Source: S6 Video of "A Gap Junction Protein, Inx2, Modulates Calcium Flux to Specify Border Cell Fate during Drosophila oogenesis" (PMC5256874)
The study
The authors examine what the gap junction protein Innexin 2 does in the follicle cells of the Drosophila ovary during oogenesis, using RNAi, mutants, drugs and live imaging. An egg chamber is a layer of somatic follicle cells around 16 germ line cells (nurse cells and oocyte).

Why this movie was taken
It is the post-treatment half of a before/after pair on one egg chamber. The chamber was incubated for 15 min in 2 mM 1-octanol, a gap junction-uncoupling agent, then washed and imaged in normal live imaging medium. The genotype given for the pre-treatment movie is Actin-Gal4; UAS-GCaMP6. GCaMP6 (green) reports free calcium, brighter when calcium rises. Left panel: green over the Nomarski image; right panel: apparently the green channel alone. Confocal imaging, about 5 s per frame; printed clock 0 to 5.501 min; scale bar 50 µm. File order and caption point to the post-treatment movie, but no label in the frames states the treatment, so a swap with its pair cannot be excluded.

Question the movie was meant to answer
What does the calcium signal in the follicle cells do over time after 1-octanol treatment, in which cells, and how strongly?

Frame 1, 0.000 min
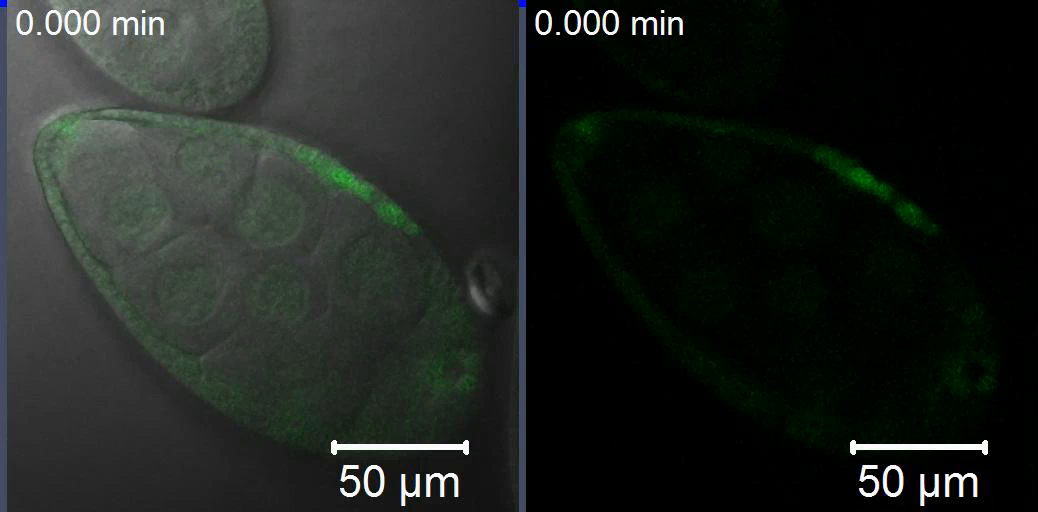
The follicle cells form a one-cell-thick epithelium around the nurse cells, whose large round nuclei show through the Nomarski image, and the oocyte, probably toward the broader end. Innexin channels join neighbouring follicle cells and let ions and small molecules pass. In other epithelia, calcium released from the ER in one cell can spread this way, probably carried by IP3 or calcium itself, so a local rise becomes a wave through many cells. Octanol closes gap junctions, though it is not specific to them and can affect membranes and other channels. The test is whether follicle cells still raise calcium, and still share it, after exposure and washout.

At the start, most of the epithelium is quiet: GCaMP6 gives only a dim, fairly even rim, consistent with resting calcium. One short run of follicle cells along one flank is already high, with two brighter patches, and a weaker signal sits at the narrow, probably anterior, tip. So calcium signalling is not abolished everywhere, if this is indeed the treated chamber. Adjacent cells could be sharing a signal or rising independently, and uneven reporter expression could add to the contrast; a single frame cannot separate these. The germ line shows only faint signal, which may be background.

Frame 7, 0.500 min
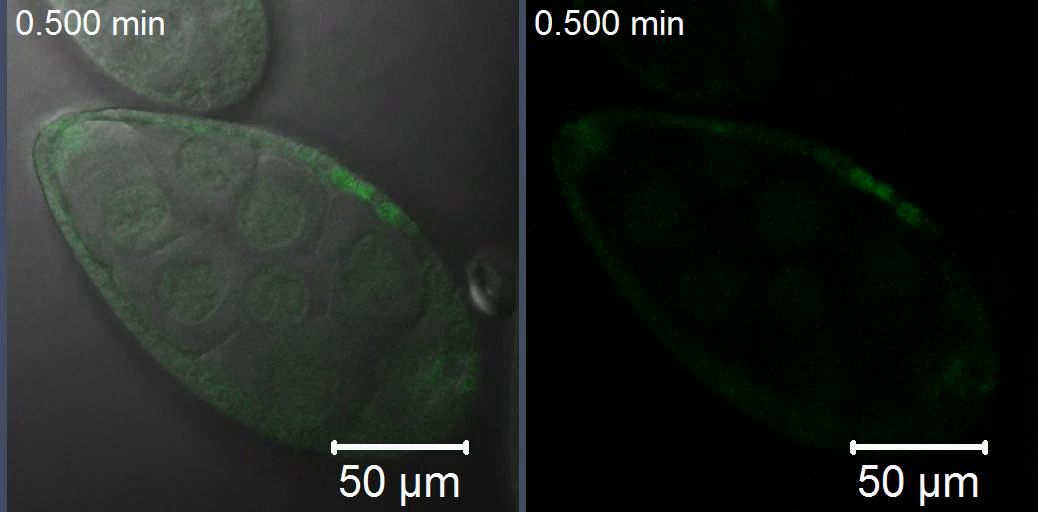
Most follicle cells in the active run are bringing calcium back down rather than passing it on. Over 30 s the stretch nearer the narrow end loses about two thirds of its GCaMP6 signal above rest, the brightest stretch beside it about 40%, and the patch nearer the oocyte about a quarter. A compact spot between those last two does not dim, so cells within one run recover at different rates. No neighbouring cell brightens in turn, so no wave leaves the group in this interval. The resting rim elsewhere also holds steady, which argues against bleaching as the main cause and makes uneven reporter expression an incomplete explanation for the starting contrast.

Pumps returning calcium to the ER or out across the plasma membrane probably drive the fall. GCaMP6 itself usually responds within seconds, so a decline lasting tens of seconds suggests slow clearance or some continuing release. The steady spot may instead be a cell with high reporter expression. Blocked junctions would fit the confinement, but so would a wave that had already passed or an ordinary local transient. At the narrow tip, the compact spot dims into a weak, diffuse signal.

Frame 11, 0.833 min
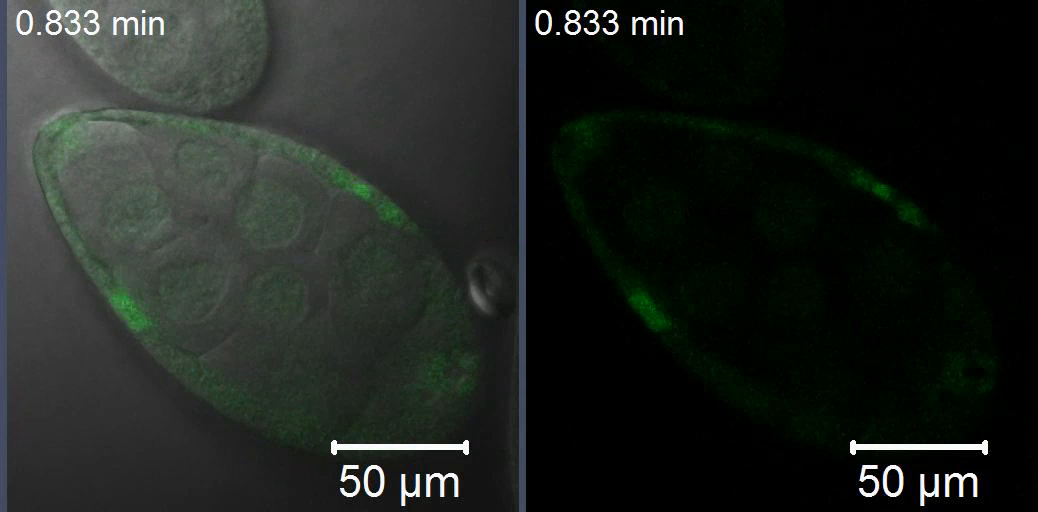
A short stretch of follicle cells on the opposite flank, beside the nurse cells, has just raised its calcium. These cells sat at the dim resting level through 0.750 min, and GCaMP6 is bright in them one frame later, so the rise took about 5 s or less. That speed suggests release from the ER, probably through IP3 receptors, although entry across the plasma membrane would also fit. The epithelium can therefore still start new calcium transients.

The signal covers only about 20 µm, probably one to a few cells, and the cells on either side remain near rest. No rise travels along the visible rim from the first group, so the two sites probably fired independently, though a route over the out-of-focus surface cannot be excluded. One frame is also too early to say whether this rise will spread. Meanwhile the first group keeps fading slowly, so the rise at the new site is much faster than recovery at the old one.

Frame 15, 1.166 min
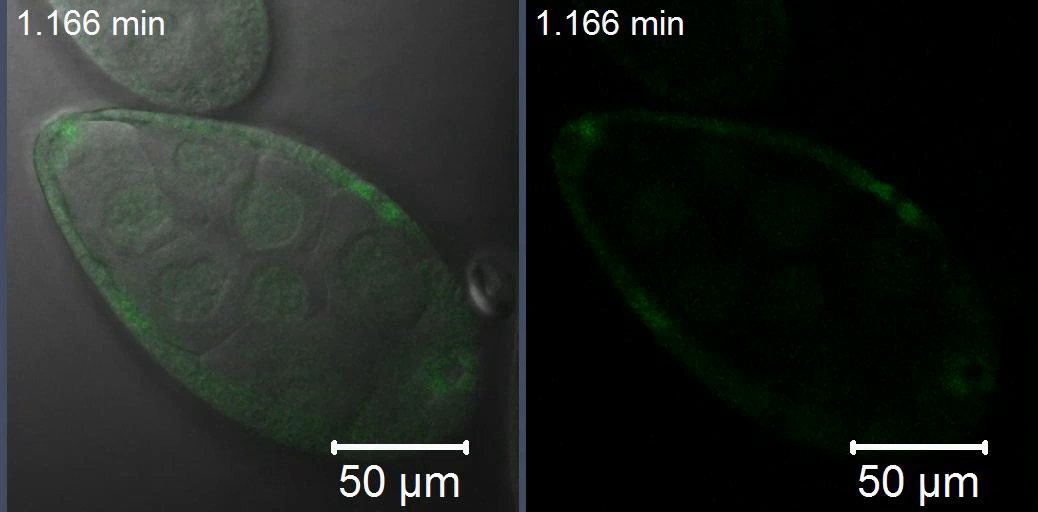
The follicle cells beside the nurse cells complete a brief, local calcium transient. After the abrupt onset, GCaMP6 peaks about 5 s later at roughly fivefold the resting rim, as the active stretch lengthens from about 20 to 30 µm, mainly toward the oocyte. It then stops at a sharp edge and fades in place, having lost about three quarters of its rise by 1.166 min. The extension could be calcium or IP3 crossing into one neighbour, a delayed rise in that neighbour, or the filling of a single cell; the boundaries are unclear. No wave continues beyond it, which fits weak coupling but also a signal too small to propagate.

These cells therefore clear most of their calcium within about 15 s, faster than the first group, whose brightest stretch is still sinking slowly toward rest. The compact spot on its oocyte side stays steady, probably from continuing release or entry, or from higher reporter expression. At the narrow tip, the site that was bright at the start rises again from about 0.9 min into a compact spot roughly 8 µm across. It gains about half its brightness, peaks near 1.08 min and is just starting to fall. No rise crosses the roughly 70 µm of rim between it and the flank site, so the tip probably fired independently.

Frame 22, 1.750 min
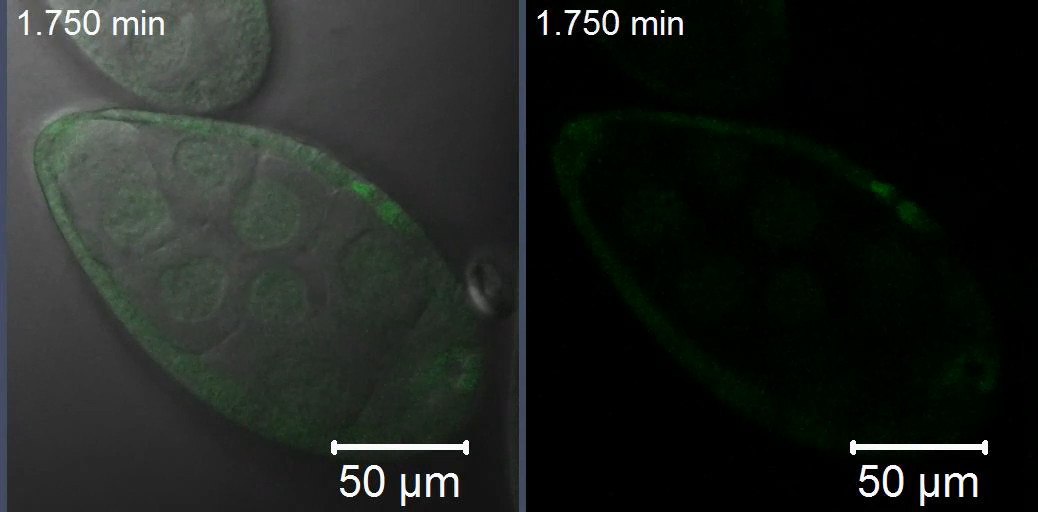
The epithelium is settling back to rest, and no new transient starts in the visible follicle cells over these 35 s. The cells beside the nurse cells finish lowering their calcium in two phases: after the fast fall, a residual GCaMP6 signal lingers slightly above the dim rim and is nearly gone by 1.750 min. The tip cells take longer to lose most of their rise. Their compact spot fades over roughly 20 to 30 s into a weak, diffuse signal, without passing a rise along either flank. Both events therefore end where they occurred, which fits poor coupling but also weak stimuli that would not spread anyway.

In the first group, the stretch that was brightest at the start now reaches nearly the level of its neighbours, about 1.5 to 2 min being needed for recovery. This leaves two small patches with a dim gap between them. The patch farther from the oocyte is the compact spot that barely changed while its neighbour faded; the other is still dimming slowly. They are probably one or two cells with sustained calcium or unusually high reporter expression, and the steadiness of the first favours expression for that cell. Either way, their neighbours show no matching rise.

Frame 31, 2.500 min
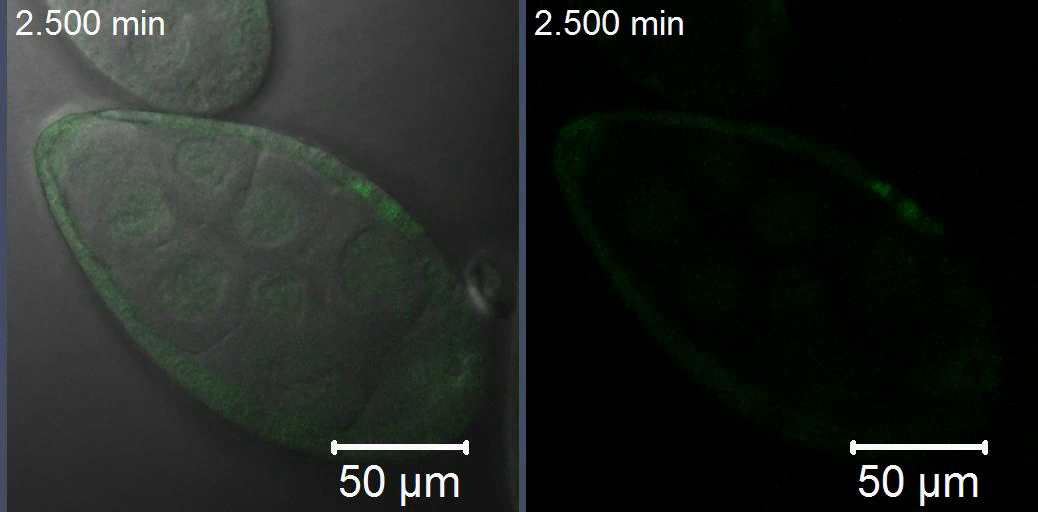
The main epithelium stays close to rest for these 45 s. No follicle cell there fires a transient like the one beside the nurse cells, and neither that site nor the tip reactivates. Spontaneous activity is therefore sparse, at least in this optical section.

A weak change appears beside the first group. From about 2.0 to 2.2 min, GCaMP6 becomes faintly visible for roughly 10 µm along the rim on the oocyte side of the second patch, and it is still there at 2.500 min. The same stretch was part of the active run at the start and had returned to rest. This may be a second, small calcium rise there, by weak leakage through remaining junctions or on its own, but a slight focus shift could also reveal it; the signal around the posterior dark spot fades over the same interval. The rise remains far weaker than the patches and does not move on as a wave.

In the adjacent egg chamber, a small group of cells near the edge, probably follicle cells, becomes weakly brighter within one frame at 2.500 min. That chamber can probably still raise calcium, unless focus brought the cells into view. In the main chamber the patches persist with the gap between them intact. Restricted spread is consistent with uncoupling, but without a strong trigger the quiet does not test coupling directly.

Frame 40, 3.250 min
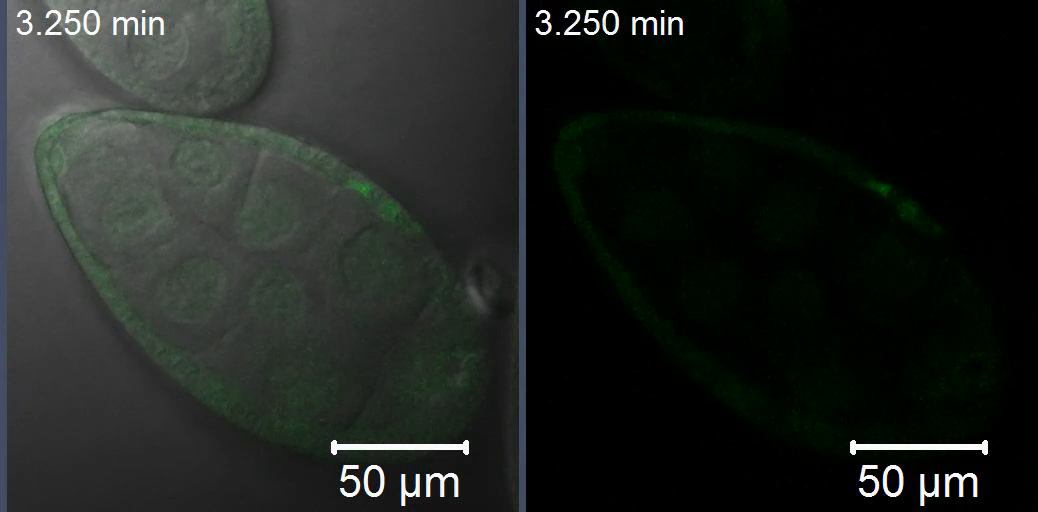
The main follicular epithelium stays near rest for another 45 s: no visible follicle cell starts a transient, and neither the site beside the nurse cells nor the tip fires again. The sparse activity so far, one brief transient and a weak rise at the tip, has not developed into repeated firing or a wave. In the adjacent egg chamber, the weak rise persists and only begins to fade, so it is a slow local signal if it is calcium at all.

In the first group, the two patches now diverge slightly. GCaMP6 in the patch nearer the oocyte becomes dimmer and more diffuse, while the other holds. If real, this means calcium is falling in one place while staying raised in the other, which stable reporter expression alone would not explain and which suggests poor equalisation between them. A small focus drift could produce the same shift: another round germ-line nucleus becomes visible beside the oocyte near 2.6 min, more likely from focus than from a germ-line calcium rise.

The faint stretch on the oocyte side persists without advancing, so it looks more like a steady low signal than the front of a spreading wave.

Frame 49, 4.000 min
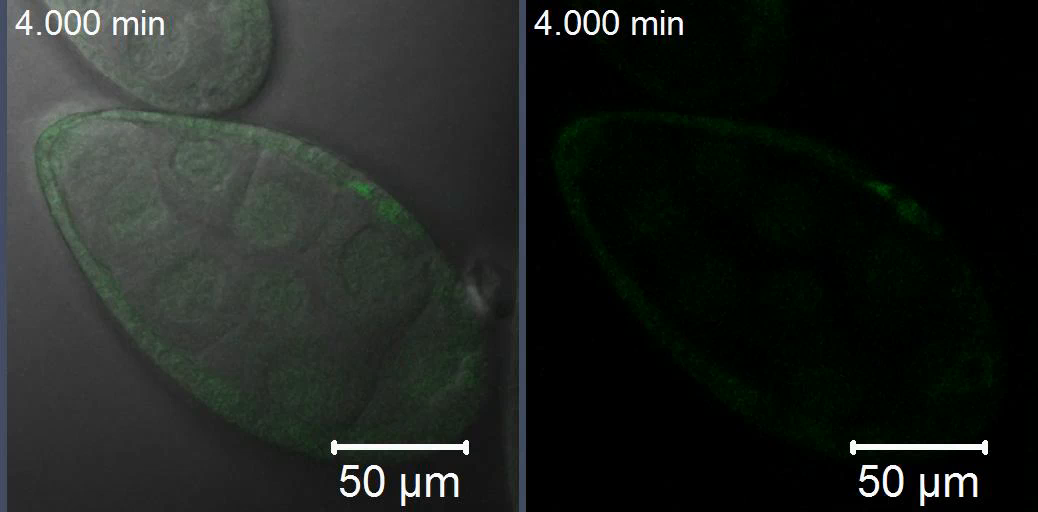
The main follicular epithelium remains near rest for another 45 s, with no new transient at the tip, beside the nurse cells or elsewhere in the visible rim. Activity in this section is still limited to the few early, local events. The weak signal in the adjacent egg chamber continues to sink slowly, without spreading.

The first group keeps its two GCaMP6 patches, and they go on diverging. The one nearer the oocyte dims by roughly a tenth, while the other flickers around a steady level and the resting rim elsewhere holds. General bleaching therefore does not explain the difference. Calcium may be falling slowly in one cell beside another whose signal is fixed by high reporter expression or sustained calcium; a cell sliding gradually out of focus remains possible. Neither patch spreads.

The faint stretch toward the oocyte has not advanced and is now barely visible. Any leakage of signal into that neighbour has therefore not grown into a wave. Lasting contrast between the patches and their neighbours fits weak coupling, but also cells that simply express more reporter.

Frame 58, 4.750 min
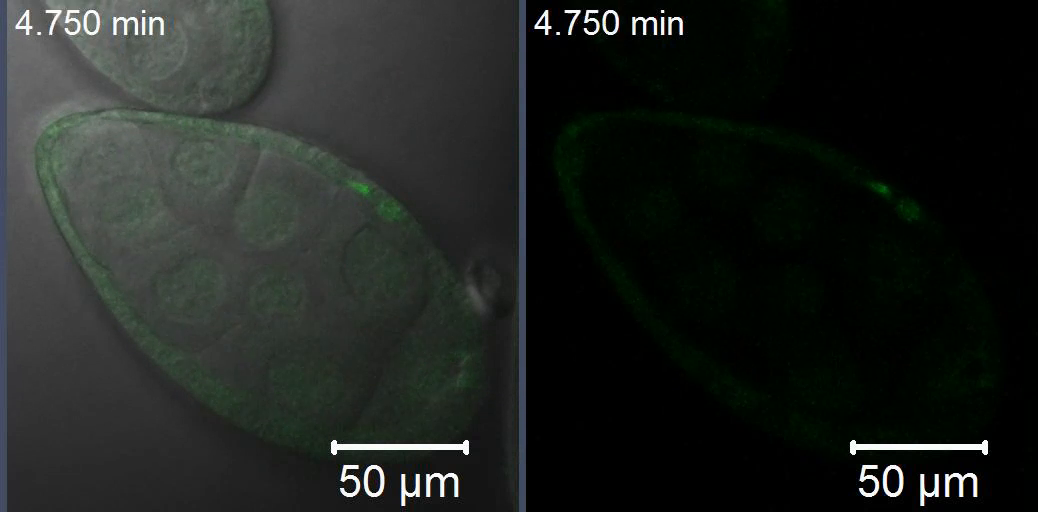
The follicle cells of the main chamber stay near rest for another 45 s. No new transient starts beside the nurse cells, at the tip or elsewhere in the visible rim, so nearly four minutes have passed since the last clear onset in this section, at the tip.

The first group's two GCaMP6 patches persist and look slightly more compact, with a dark gap still between them. Neither is dimmer than at 4.000 min, and the one farther from the oocyte remains clearly the brighter. Its signal has stayed nearly constant for minutes, whereas the transient beside the nurse cells had mostly cleared within a minute. Such steadiness fits high reporter expression or chronically raised calcium, perhaps from stress or damage. The patch nearer the oocyte has stopped falling for now, still above the resting rim.

The faint stretch toward the oocyte can no longer be told from the resting rim, so any rise there ended without recruiting further cells. If the patches do hold high calcium, their neighbours do not share it visibly, which fits weak coupling without proving it.

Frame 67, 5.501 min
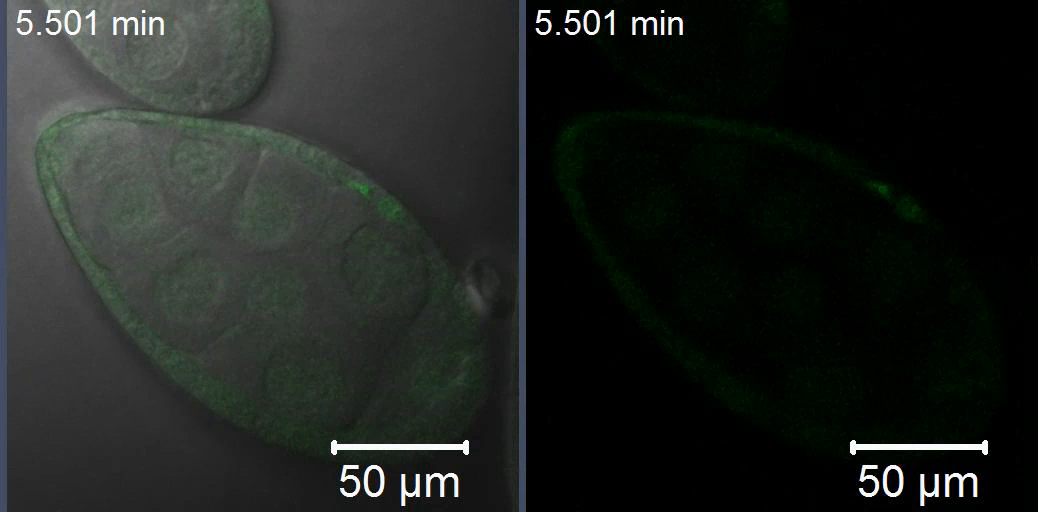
The follicle cells of the main chamber end the movie near rest, with no new transient at the tip, beside the nurse cells or elsewhere in the visible rim. The first group's two GCaMP6 patches remain in place with the gap between them. Both look slightly dimmer at the end, but the nurse cell nuclei also lose sharpness, so focus drift could explain this as well as falling calcium. In the adjacent egg chamber, the cells that brightened near 2.5 min are almost back to their earlier level, while a weak signal remains at the edge of the field; no new rise starts there in the last frame.

Over 5.5 min, the main chamber showed a slow decline in the first group, one brief transient and a weak rise at the tip, all early and local, then only a faint, slow change beside the patches. These cells can therefore raise and clear calcium, but no wave crossed the section. That fits uncoupling by octanol; weaker triggering, perhaps from octanol's other effects, would look similar. Separating them needs comparison with the pre-treatment movie and a solvent control.

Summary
Follicle cells form a single-layered epithelium around the germ line. Each can raise cytosolic calcium, probably by ER release, and pump it back down; innexin channels can let calcium or IP3 reach neighbours. In this chamber, most cells stayed near rest. At 0.000 min, a run of roughly 55 µm along one flank was already high. Its brightest stretch faded over 1.5 to 2 min. Two small patches on its oocyte side, with a dim gap between them, lasted to 5.501 min: one stayed nearly steady, and the one nearer the oocyte lost about half its brightness. At 0.833 min, cells beside the nurse cells on the opposite flank fired within about 5 s and lengthened from 20 to 30 µm; they lost about three quarters of the rise by 1.166 min and nearly all by 1.75 min. The narrow tip brightened weakly, peaking near 1.08 min, and then faded. From about 1.75 min, no clear new transient began in the main chamber's visible rim, and no wave crossed it. A faint extension beside the patches appeared near 2.1 min and was gone by 4.750 min. A weak rise also appeared in the adjacent chamber at 2.500 min. Cells could therefore start and end calcium signals, but these stayed local.

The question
After treatment, assuming this is the treated chamber, calcium signalling is sparse, local and mostly early. The strong signals are the flank run (0.000 to 0.500 min) and the brief transient beside the nurse cells (0.833 to 1.166 min), about fivefold above rest; the tip is weak. The remaining rim stays dim, as at 2.500, 4.000 and 5.501 min. The paired pre-treatment movie, over the same duration, shows five clear onsets in the visible section, scattered to its end, against two here. Its last event grows from about 21 to 53 µm in 20 s and is still growing when it ends, and its tip fires about fourfold. Yet another pre-treatment event on that flank stops at about 36 µm, so a short local transient does not by itself show uncoupling. The comparison supports fewer, and probably smaller, events after octanol. It does not separate lost coupling from weaker triggering, toxicity, or run-down with time: this is one chamber, with uncalibrated reporter and no solvent control. Other work gives gap junctions and Inx2 a role in calcium waves of fly wing discs (PMC4980486).

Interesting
1. The two flank patches outlast the decline around them. They may be cells with high reporter expression, chronically raised calcium or damage. Similar compact, lasting bright spots are present in the pre-treatment movie, so octanol is not needed to produce them, although I cannot match individual cells. I am confident they persist, but unsure why. A calcium-insensitive red protein co-expressed with GCaMP6, plus a viability dye, would separate these.

2. Clear activity in the main chamber is confined to about the first 1.3 min, although octanol had been washed out. Handling may have triggered the early signals, or stores may have run down; with so few events, chance is also plausible, and the pre-treatment movie itself has quiet gaps of about a minute or more between onsets. My confidence is low. Longer recordings with varied delays after washout, followed by thapsigargin to test store content, would help.

3. Near the broad, probably posterior, end, a weak GCaMP6 signal surrounds a small dark spot at 0.000 min and is much less distinct by 2.500 min. Posterior follicle cells could be lowering calcium around a non-expressing cell, but focus drift is more likely, because the Nomarski structure there changes too and a further germ-line nucleus becomes visible near 2.6 min. My confidence is low. Z-stacks with a polar cell marker and a membrane marker would test it.

